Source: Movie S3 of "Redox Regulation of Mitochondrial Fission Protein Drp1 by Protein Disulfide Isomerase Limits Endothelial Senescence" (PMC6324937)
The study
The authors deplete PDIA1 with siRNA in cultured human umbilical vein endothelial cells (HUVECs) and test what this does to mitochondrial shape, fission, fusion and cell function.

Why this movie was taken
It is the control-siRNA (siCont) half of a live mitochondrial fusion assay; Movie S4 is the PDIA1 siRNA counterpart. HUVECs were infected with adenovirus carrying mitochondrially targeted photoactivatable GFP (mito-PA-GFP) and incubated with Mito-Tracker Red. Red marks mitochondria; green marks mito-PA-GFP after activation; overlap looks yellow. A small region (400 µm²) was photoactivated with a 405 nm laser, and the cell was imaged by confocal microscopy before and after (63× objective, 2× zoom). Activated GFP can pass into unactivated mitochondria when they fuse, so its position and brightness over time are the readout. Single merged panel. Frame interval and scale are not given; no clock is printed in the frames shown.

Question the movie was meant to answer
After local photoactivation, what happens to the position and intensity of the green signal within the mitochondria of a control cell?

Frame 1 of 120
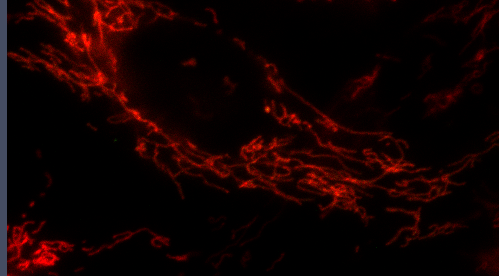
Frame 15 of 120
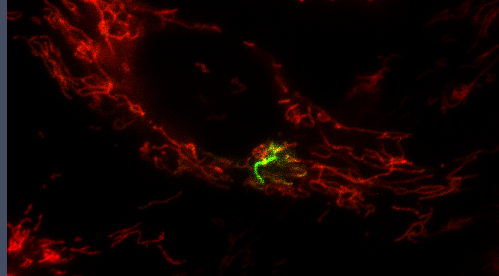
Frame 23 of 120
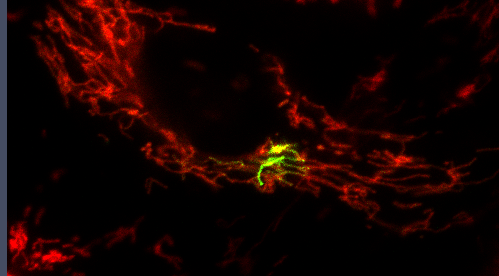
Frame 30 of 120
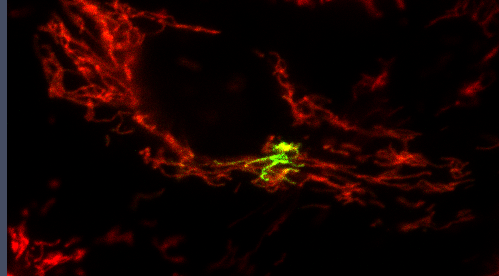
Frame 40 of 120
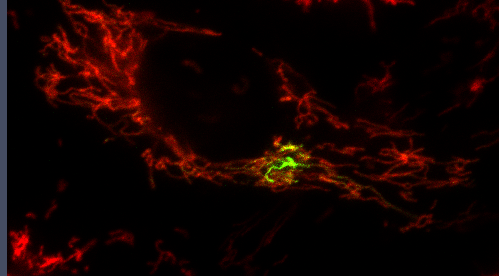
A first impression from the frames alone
Mitochondria curl up behind the shifting nucleus and straighten ahead of it. Seen: at frame 1 the far-side mitochondria include long, straight threads reaching toward the field edge. By about frames 47-86 they are shorter in reach, wavy, hooked and looped, gathered into a rounded cluster. On the side toward which the nucleus shifts, tubules become a straighter, more parallel fan by frames 89-120. Inference: the network may record a mechanical asymmetry, with slack or compression at the rear as the cell or nucleus moves and tension or microtubule alignment at the front. The notes report the nuclear shift and rear clustering but not this opposite change in tubule shape. If real, tubule curvature could report intracellular strain in a migrating endothelial cell.

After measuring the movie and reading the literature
Rear mitochondria curl briefly; front ones never straighten
In one control endothelial cell, mitochondria on the trailing side of the shifting nucleus became more hooked for several minutes and then mostly straightened again, but those on the leading side did not straighten and neighbouring cells showed bends that came and went by similar amounts.

The claim needs four things: rear curling, front straightening, a link to nuclear movement, and a mechanical cause. The front test came out against it, the link is weak, and the cause cannot be tested: membrane, microtubules and myosin are neither imaged nor perturbed. Rear curling is seen in 1 of 1 cell with a shifting nucleus; front straightening in 0 of 1.

Rear mitochondria begin as long, fairly straight threads running to the field edge. By frames 60-90 many are hooked or looped. Traced curvature rises from 0.059 to 0.078 per pixel, and clearly bent segments from 6% to about 21%; both mostly return by frames 101-120. The rise holds at three tracing thresholds and is not reproduced by blurring or dimming early frames. It exceeds the front at the same time.

Several results limit this. Neighbouring mitochondria swing just as far: the top-right group goes from 0.051 to 0.075 and partly back, and the lower-left group falls to 0.047 and then climbs to 0.080. Pooling these groups had made the rear look more special than it is. The cell's lower margin becomes bent late and does not recover, and rear local order recovers only in part. So neither rear specificity nor full reversal is established.

Ahead of the nucleus, tubules are aligned from frame 1. Alignment stays between 0.58 and 0.67, and curvature rises slightly. The late fan is not a straightening.

The nucleus shifts rightwards by about 44 pixels, roughly 6 µm in 20 min, but neighbours also move 10-31 pixels. Rear tips and rear nuclear edge advance together, so reach is nearly constant, although the field edge clips early frames. Curvature does not follow nuclear speed at zero lag.

Most likely this is ordinary remodelling with some focus contribution, which peaked in the rear. Slack during withdrawal of the cell's rear remains possible. None of the three other movies shows a clear nuclear shift, so it cannot be repeated there. S1 has hooking tubules beside a nearly static nucleus, though its overall curvature is flat.

The paper uses S3 only for GFP spread; Fig. 3C crops out most of the rear cluster, and no supplementary legend covers this assay. Bending of mitochondria by the cytoskeleton is known (PMC10008531). What is left is one modest endothelial example of untested cause.

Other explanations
1) Withdrawal of the cell's rear leaves some tubules slack, about 30%. For: rear tips and nuclear rear edge advance together (46 and 49 px); thread direction turns from 42 to about 15 deg. Against: no membrane seen, early frames clipped, neighbours swing similarly, lower margin does not revert.
2) Focus or tracing artefact for the whole rear rise, about 10%. For: shared jump at the frame-21 refocus. Against: blur and dimming do not reproduce the segment rise.
3) Nucleus-driven rear compression with front tension, about 5%. Against: no front straightening, reach nearly constant. Lag correlation reaches only 0.46 at the longest of nine lags tried.
Dye, low serum or light stress could underlie any of these; not separable here.

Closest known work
Nearest: PMC10008531 (opened). In Xenopus melanocytes mitochondrial orientation follows microtubules; actin and vimentin increase bending; curvature is followed over seconds to minutes. Same: mitochondrial curvature changes as a readout of cytoskeletal forces. Differs: single organelles, no nuclear displacement, no front/rear comparison, not endothelial. Left as new: one endothelial example of temporary rear curling, of untested cause.
PMC6013701 (opened): rod-like mitochondria shorten in retrograde transport; length, not curling.
PMC6723503 (opened): review of mitochondrial mechanobiology; no curling behind a nucleus in the passages read.
Title and abstract opening only: PMC9283365 and PMC11697242, microtubule buckling and bending.
Ten searches of open literature found no report of rear-specific curling in a migrating endothelial cell.

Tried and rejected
First nuclear fit gave no output, redone; late ellipse heights are unreliable, so x and edge positions are used. Phase-correlation drift was unstable, replaced by template tracking, which can slip. Junction-inclusive bend index is focus-confounded. Lag search gave no clear peak. My first conclusion, that the rear rise was specific because it exceeded pooled neighbours, was weakened when they were split. Tests that the strain claim needs but cannot be run here: membrane and microtubule imaging, myosin or microtubule perturbation, more cells with moving nuclei.

